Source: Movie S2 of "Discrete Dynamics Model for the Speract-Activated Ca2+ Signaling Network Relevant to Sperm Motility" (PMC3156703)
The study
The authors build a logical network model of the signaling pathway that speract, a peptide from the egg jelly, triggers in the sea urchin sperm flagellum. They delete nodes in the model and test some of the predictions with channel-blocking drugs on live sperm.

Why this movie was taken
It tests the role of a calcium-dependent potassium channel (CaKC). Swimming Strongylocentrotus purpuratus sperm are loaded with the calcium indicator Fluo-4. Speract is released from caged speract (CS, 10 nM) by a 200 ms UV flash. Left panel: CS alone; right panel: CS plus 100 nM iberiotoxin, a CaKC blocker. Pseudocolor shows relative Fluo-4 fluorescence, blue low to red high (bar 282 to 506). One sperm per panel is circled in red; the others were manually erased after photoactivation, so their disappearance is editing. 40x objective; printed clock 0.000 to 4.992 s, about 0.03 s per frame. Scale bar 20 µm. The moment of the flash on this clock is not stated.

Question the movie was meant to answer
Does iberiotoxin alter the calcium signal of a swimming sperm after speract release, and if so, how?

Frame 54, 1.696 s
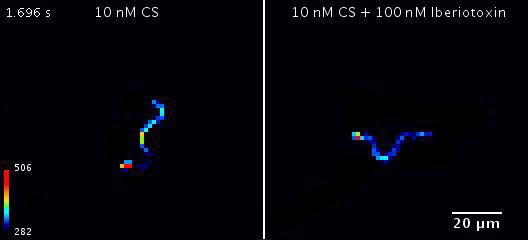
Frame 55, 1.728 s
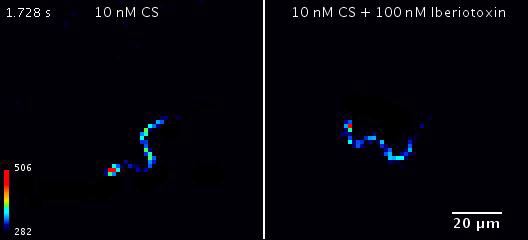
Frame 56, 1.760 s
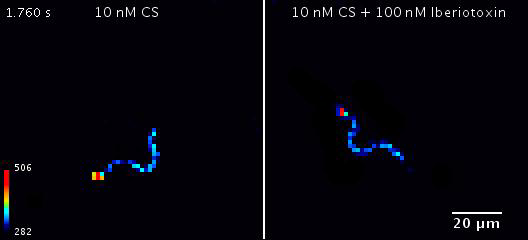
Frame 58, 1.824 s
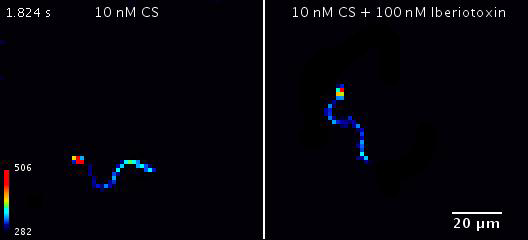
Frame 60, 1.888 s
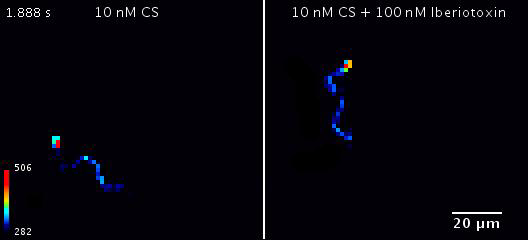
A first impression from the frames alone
Control flagellar Ca2+ highs recur at about one per swimming orbit and at a similar place on the circle. Seen in frames: the control's flagellum is strongest near 1.75, 3.68 and 4.45-4.54 s, with a weak distal fragment at about 2.67 s. Each time the head is in roughly the same lower part of its circle. The spacings (about 0.9, 1.0 and 0.8 s) are close to the orbit time I estimate from head positions, about 0.85-0.9 s. The flagellum is dark at 2.27-2.56 s and 3.39 s, on the opposite or adjacent side. The weak fragment may be a failed or subthreshold pulse that the count of four rises leaves out. Inference: Ca2+ entry may be paced by the orbit, for example because the cell repeatedly crosses a gradient of uncaged speract, or the swimming plane may be tilted so the flagellum enters focus once per lap. The lock is imperfect, since signal also appears on the far side near 3.1 and 4.13 s.

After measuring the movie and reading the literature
Sperm calcium pulses not tightly tied to swimming circle
After the egg peptide was released, one control sperm's tail calcium pulsed about as often as the sperm circled, but once all six of its pulses were counted they were not held to one place on the circle, and seven other tracked control sperm showed no tight lock, although a loose one could not be ruled out.

Sea urchin sperm swim in circles, and speract makes the flagellum fire calcium pulses that turn the cell. If pulses were held to one place on the circle, something met once per lap, a chemical slope or a focal plane, could be timing them. Two direct tests cannot be done here: mapping the UV flash, and imaging in several planes. What follows concerns timing; cause is untested.

I decoded the colour scale, tracked the one control head, and took orbital phase from swimming direction. The orbit averages 0.90 s. The reader's four moments are real: signal is present near each time the head is lowest. But 2 of 6 pulses are elsewhere, at 3.10 s at the very top and 4.26 s near the top. With all six, phases are not concentrated (p=0.51); the chosen four give p=0.028, which shows the effect of selection. A simulated tight lock scores 0.83 against the observed 0.29.

Focus fails as the main cause: the control flagellum stays lit through 0.97 of an orbit, while the iberiotoxin flagellum stays dark for 0.97 and 1.25 orbits, one cell each.

Movie S1 shows the unerased population. None of 7 control tracks is significant by signal-weighted phase; by peaks, 1 of 6 is (p=0.048, uncorrected). Eight of 21 intervals are within 15% of one orbit, 6.8 expected by shuffling (p=0.35). The pooled test would always have found a tight lock and a moderate one in 72% of runs.

Some results went against me. Six of 7 tracks score above their null, pooled p is 0.07-0.13, the median interval is 0.94 orbit, and a loose lock would be found in only 26% of runs. A pooled heading test gave p about 0.04 on non-independent pulses. Tracks come close to one another in up to 25% of frames. So tight locking is rejected in these cells; loose coupling is not. I lowered autonomous pulses to 65% and put loose pacing at 25%.

The paper counts fluctuations (Fig 7B) and delays (Fig 8); I found no phase analysis in the passages read. Text S1 was unavailable. The nearest work, PMC7093112, opened in passages, tested entrainment directly in this species: steep gradients entrain the oscillator, shallow ones leave it free-running. One 4 mm fibre configuration gave no chemotaxis, but the flash profile here is unknown. Immobilised sperm also fire trains.

The stated pattern, highs at one place once per orbit, is best explained by two similar timescales plus selection of fitting peaks. Nothing new remains.

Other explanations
1. Loose or intermittent pacing by a speract gradient (about 25%). For: the S1 lean above; entrainment by steep gradients is published in this species. Against: tight lock rejected; S1 pulse headings relative to the field centre are random (R=0.02, n=28 pulses, 7 tracks), though the field centre was assumed to be the light centre. S1's caption names a 4000 µm light guide; in the eLife study the 4 mm f4 configuration gave neither accumulation nor a significant chemotactic index, but f5, which is listed as the same four fibres in five configurations, did give a significant index, so fibre size alone does not settle it. UV map missing here.
2. Tilted plane, flagellum in focus once per lap (about 5% as main cause). Against: flagellum lit through 0.97 orbit; iberiotoxin flagellum dark 0.97 and 1.25 orbits, n=1 cell each; detrended head signal not phase-dependent (p=0.74); head signal rises with the first pulse. No multi-plane test exists, so partial focus modulation is untested.
3. Two pulses per orbit (about 5%): second harmonic p=0.18 for peaks, 0.66 for onsets, one cell.
Separate lead: pooled S1 control headings share a direction, R=0.34, p about 0.04, n=28 non-independent pulses, uncorrected; absent in iberiotoxin (R=0.11, n=15, p=0.84).

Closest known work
Nearest, opened in passages: PMC7093112 (eLife 2020). Same: S. purpuratus, caged speract, fluo-4, and the same idea, calcium oscillator and once-per-circle stimulus as coupled oscillators, entrained only when the gradient is steep enough. Differs: up to a thousand cells, mapped gradients. It summarises Guerrero 2010a (not opened): L. pictus pulses while descending the gradient; S. purpuratus similar trains with no preference for the centre. Nothing is left as new here.
PMC7067495 (PLoS Comput Biol 2020, passages read): spike trains with changing intervals in immobilised S. purpuratus sperm.
PMC3156703 (source, passages read): counts and turns, no phase analysis found.
PMC4365479 (Ciona; title and opening only).

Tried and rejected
A nearest-neighbour tracker on S1 fragmented and was discarded; a beam-search tracker was used. It kept 7 control and 8 iberiotoxin tracks, 1-25% of points interpolated in control. Control heads were within 12 blocks of another tracked head in 1-25% of frames, so pulses can be cross-contaminated; iberiotoxin tracks 0 and 6 seem to cover the same circle. The S2 iberiotoxin track has one 14.9-block jump, so only dark spans were used. Registration of S2 on S1 failed as run. S1 phase tests repeated at four thresholds (100, 150, 250, 400): pooled p 0.11, 0.13, 0.08, 0.07; peak-based pooled p=0.18. Second-harmonic and outward-heading tests found nothing. Turn rate leads flagellar signal (r about 0.63 at about 0.16 s); heading-based phase is itself altered by turns, and this was not pursued.

